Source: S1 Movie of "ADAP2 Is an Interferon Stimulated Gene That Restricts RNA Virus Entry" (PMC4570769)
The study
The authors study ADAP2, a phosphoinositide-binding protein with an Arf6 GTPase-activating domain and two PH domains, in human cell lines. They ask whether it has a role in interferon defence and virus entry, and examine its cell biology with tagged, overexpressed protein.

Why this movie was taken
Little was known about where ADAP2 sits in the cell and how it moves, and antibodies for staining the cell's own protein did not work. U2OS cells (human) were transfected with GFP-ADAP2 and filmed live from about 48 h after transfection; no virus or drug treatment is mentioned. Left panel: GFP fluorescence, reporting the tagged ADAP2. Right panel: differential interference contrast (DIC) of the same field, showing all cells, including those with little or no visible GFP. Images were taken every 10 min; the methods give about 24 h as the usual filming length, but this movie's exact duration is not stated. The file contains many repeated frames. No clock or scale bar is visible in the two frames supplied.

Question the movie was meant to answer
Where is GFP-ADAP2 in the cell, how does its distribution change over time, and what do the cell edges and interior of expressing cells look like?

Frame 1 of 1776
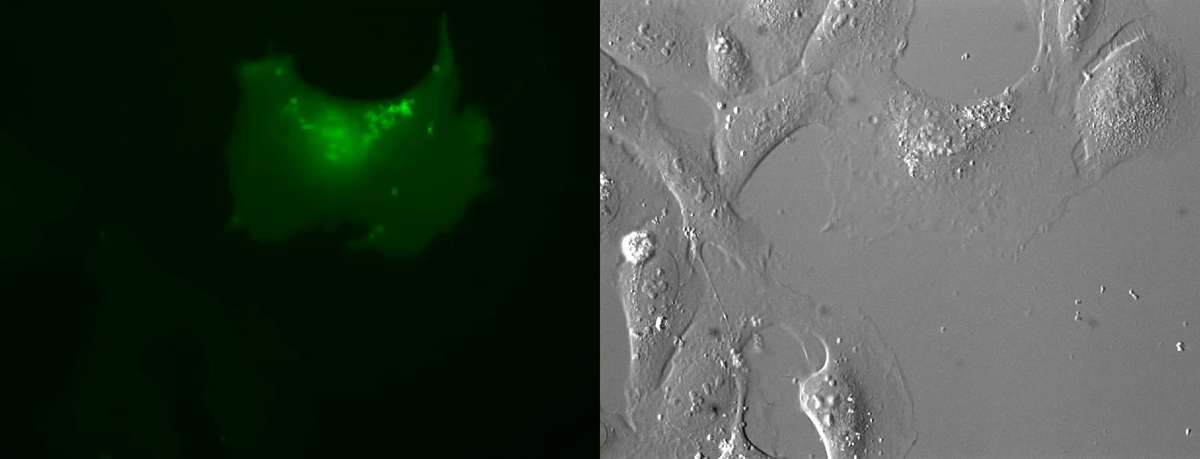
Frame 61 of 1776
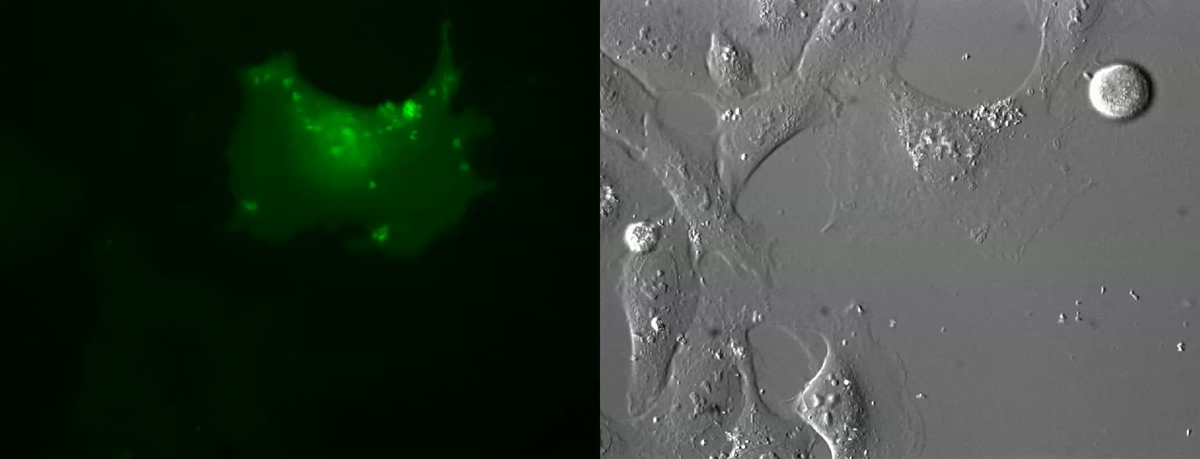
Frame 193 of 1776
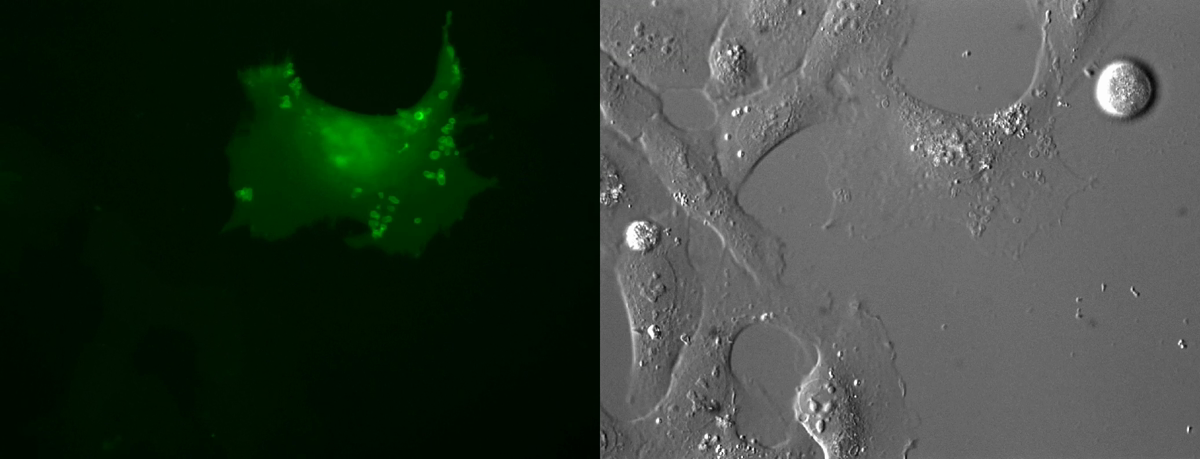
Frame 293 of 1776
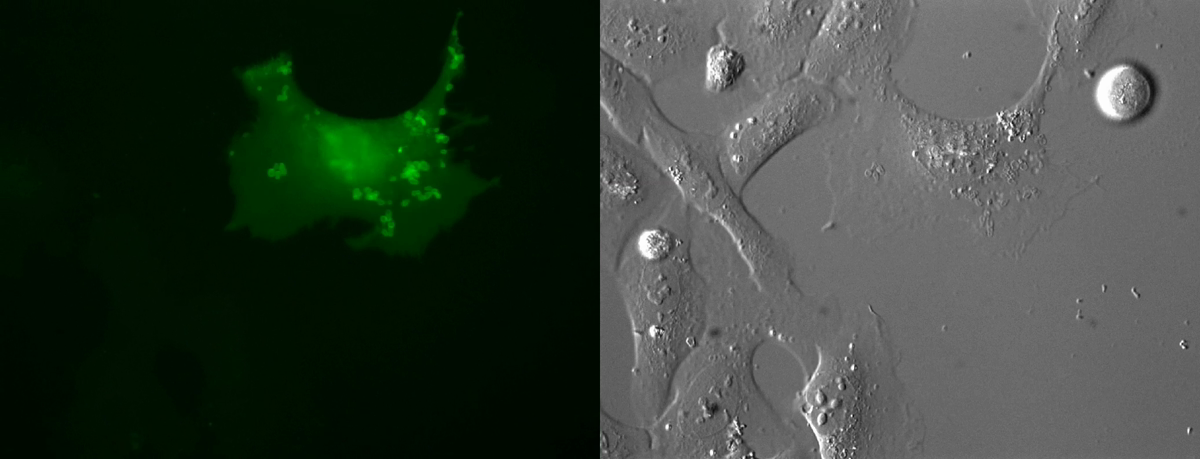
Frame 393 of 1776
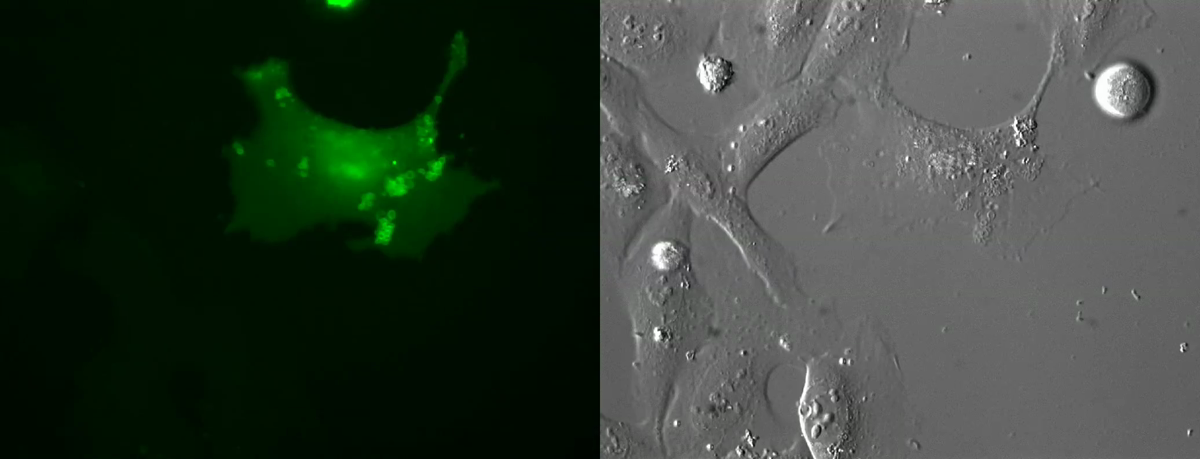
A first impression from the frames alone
GFP-ADAP2 moves from a diffuse pool and compact granules onto many ring-shaped vesicles soon after filming starts, with little change in total signal. Seen: at frame 1 the label is diffuse plus compact bodies along the concave edge. By 102-203, rings appear near several margins, then move inward and gather. My earlier measurement was that labelled vesicle area roughly triples by 655 while total GFP rises only about a tenth. Inference: this is redistribution, or creation of new target membrane, rather than more protein. The cells were about 48 h past transfection, so an onset in the first nominal hour or two of filming is odd. Imaging light, a temperature or medium change, or a burst of macropinocytosis-like uptake could trigger it, as could better focus. If light is the trigger, the distribution seen would partly reflect a stress response.

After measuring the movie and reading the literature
Ring-shaped vesicles build up early in filming
In the first hour or two of this movie one cell carrying the tagged protein ADAP2 makes many new ring-shaped vesicles at its edges and gathers them inside, which fits the fluid-drinking process the paper already describes, and whether the filming itself set it off was not tested.

The test that matters most for the proposed trigger, unexposed sister cells or a light-dose series, does not exist in this paper's movies. What follows is one cell.

That cell does gain many ADAP2-coated vesicles. Of 54 real time points, the first few show the fastest change: vesicle area goes from 1191 pixels to 2747 in 30 min and 3331 in 80 min, then nearly levels off. The rise near 200 min is 2.6- to 4.4-fold across four thresholds. Total GFP stays within 3% over this period. Yet signal standing out in vesicles grows only from about 2% to 7%, so most ADAP2 stays diffuse, and rings and a labelled cluster are present at frame 1. The wording of the finding is too strong.

Focus improved at the fourth time point, and blurring shows that early spot counts cannot be trusted. It is not the whole story: much later frames as soft as the first have over twice the spots, and DIC shows ring outlines arising in right and lower margins that had few or none. The left margin shows no such DIC change.

The best explanation is a spell of ADAP2-driven macropinocytosis. This is inferred: dextran, EIPA, Rab34 and Arf GAP evidence comes from other cells in the paper. Fig 2A prints this same cell from 0 to 60 min, and the text describes vesicles internalising from ruffles and moving inward.

The rise is not a general response to filming. It is clear in 2 of 5 wild-type movies, S1 and S10, and takes the form of an early burst only in S1. S10 climbs steadily, with total signal also rising; S7 is equivocal; S3 starts full and stays flat; S9 falls. Fixed cells without time-lapse already carry about 7-55 vesicles, so light is not needed, though it could add more. Three sampled neighbour zones show no vesicle burst in DIC.

One clue keeps stress possible: two neighbours stay round for about 160 and 270 min before dividing. Blue light can slow mitosis, but was not a reliable sign in another cell line, and transfection or the cell line may be responsible.

What remains beyond the source paper is a time course in one cell. Its cause is untested; I give filming stress about 10-12%.

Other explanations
1) Filming light, medium or temperature change as a main trigger, about 12%. For: timing near frame 1 in S1; one neighbour stays round ~160 min before dividing and another ~270 min in view (2 cells), against ~20 min NEBD to segregation in low-light RPE1 (28.8 min in high light) and 60 min (low) or 115 min (high light) example mitoses in PC3, where delay was not statistically reliable. Against: early burst in only 1 of 5 movies; S3 flat, S9 falling; no DIC burst in 3 sampled neighbour zones; fixed cells without time-lapse already have ADAP2 vesicles, ~15-55 per cell (Fig 3G) and ~7-45 (S2B, vector). These show light is not required; they do not exclude that it adds more, and my S1 spot counts (>100) use another method so cannot be compared.
2) Focus alone, about 5%: contributes at frames 94-160 and undermines early spot counts; not sufficient, by matched later frames and DIC.
3) More protein: not supported in S1 (flat total); possible in S10.
4) Label joining old vesicles, about 8%: disfavoured at the right and lower margin, where DIC rings are new; cannot be excluded in the crowded centre.

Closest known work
Nearest: PMC4570769 (source, opened): same cell, same vesicles; what is left is only a time course in one cell. PMC3527619 (opened): ADAP2/centaurin-alpha2 is diffuse and is reported to move to plasma membrane after EGF; different trigger and target. PMC10620154 and PMC8718804 (opened): blue light and mitosis or motility; passages read do not concern macropinosomes. PMC12347555 (opened): ADAP2 in cardiomyocytes, no vesicle time course in passages read. PMC8590015, PMC4179697, PMC4337568 (search abstracts only): PH-domain protein on new macropinosomes, review of the pathway, Arf GAPs at Salmonella ruffles. Two searches on light or oxidant-induced macropinocytosis gave no direct match for light.

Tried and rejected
Automatic ring count: too insensitive. Focus-only: rejected as sufficient, but accepted as contributing. More protein: flat in S1. General stress burst in neighbours: not seen in 3 zones. A general rise after filming starts: fails in S3 and S9, equivocal in S7. Not opened: S2, S4, S5, S6, S8, S12 (five-movie limit).

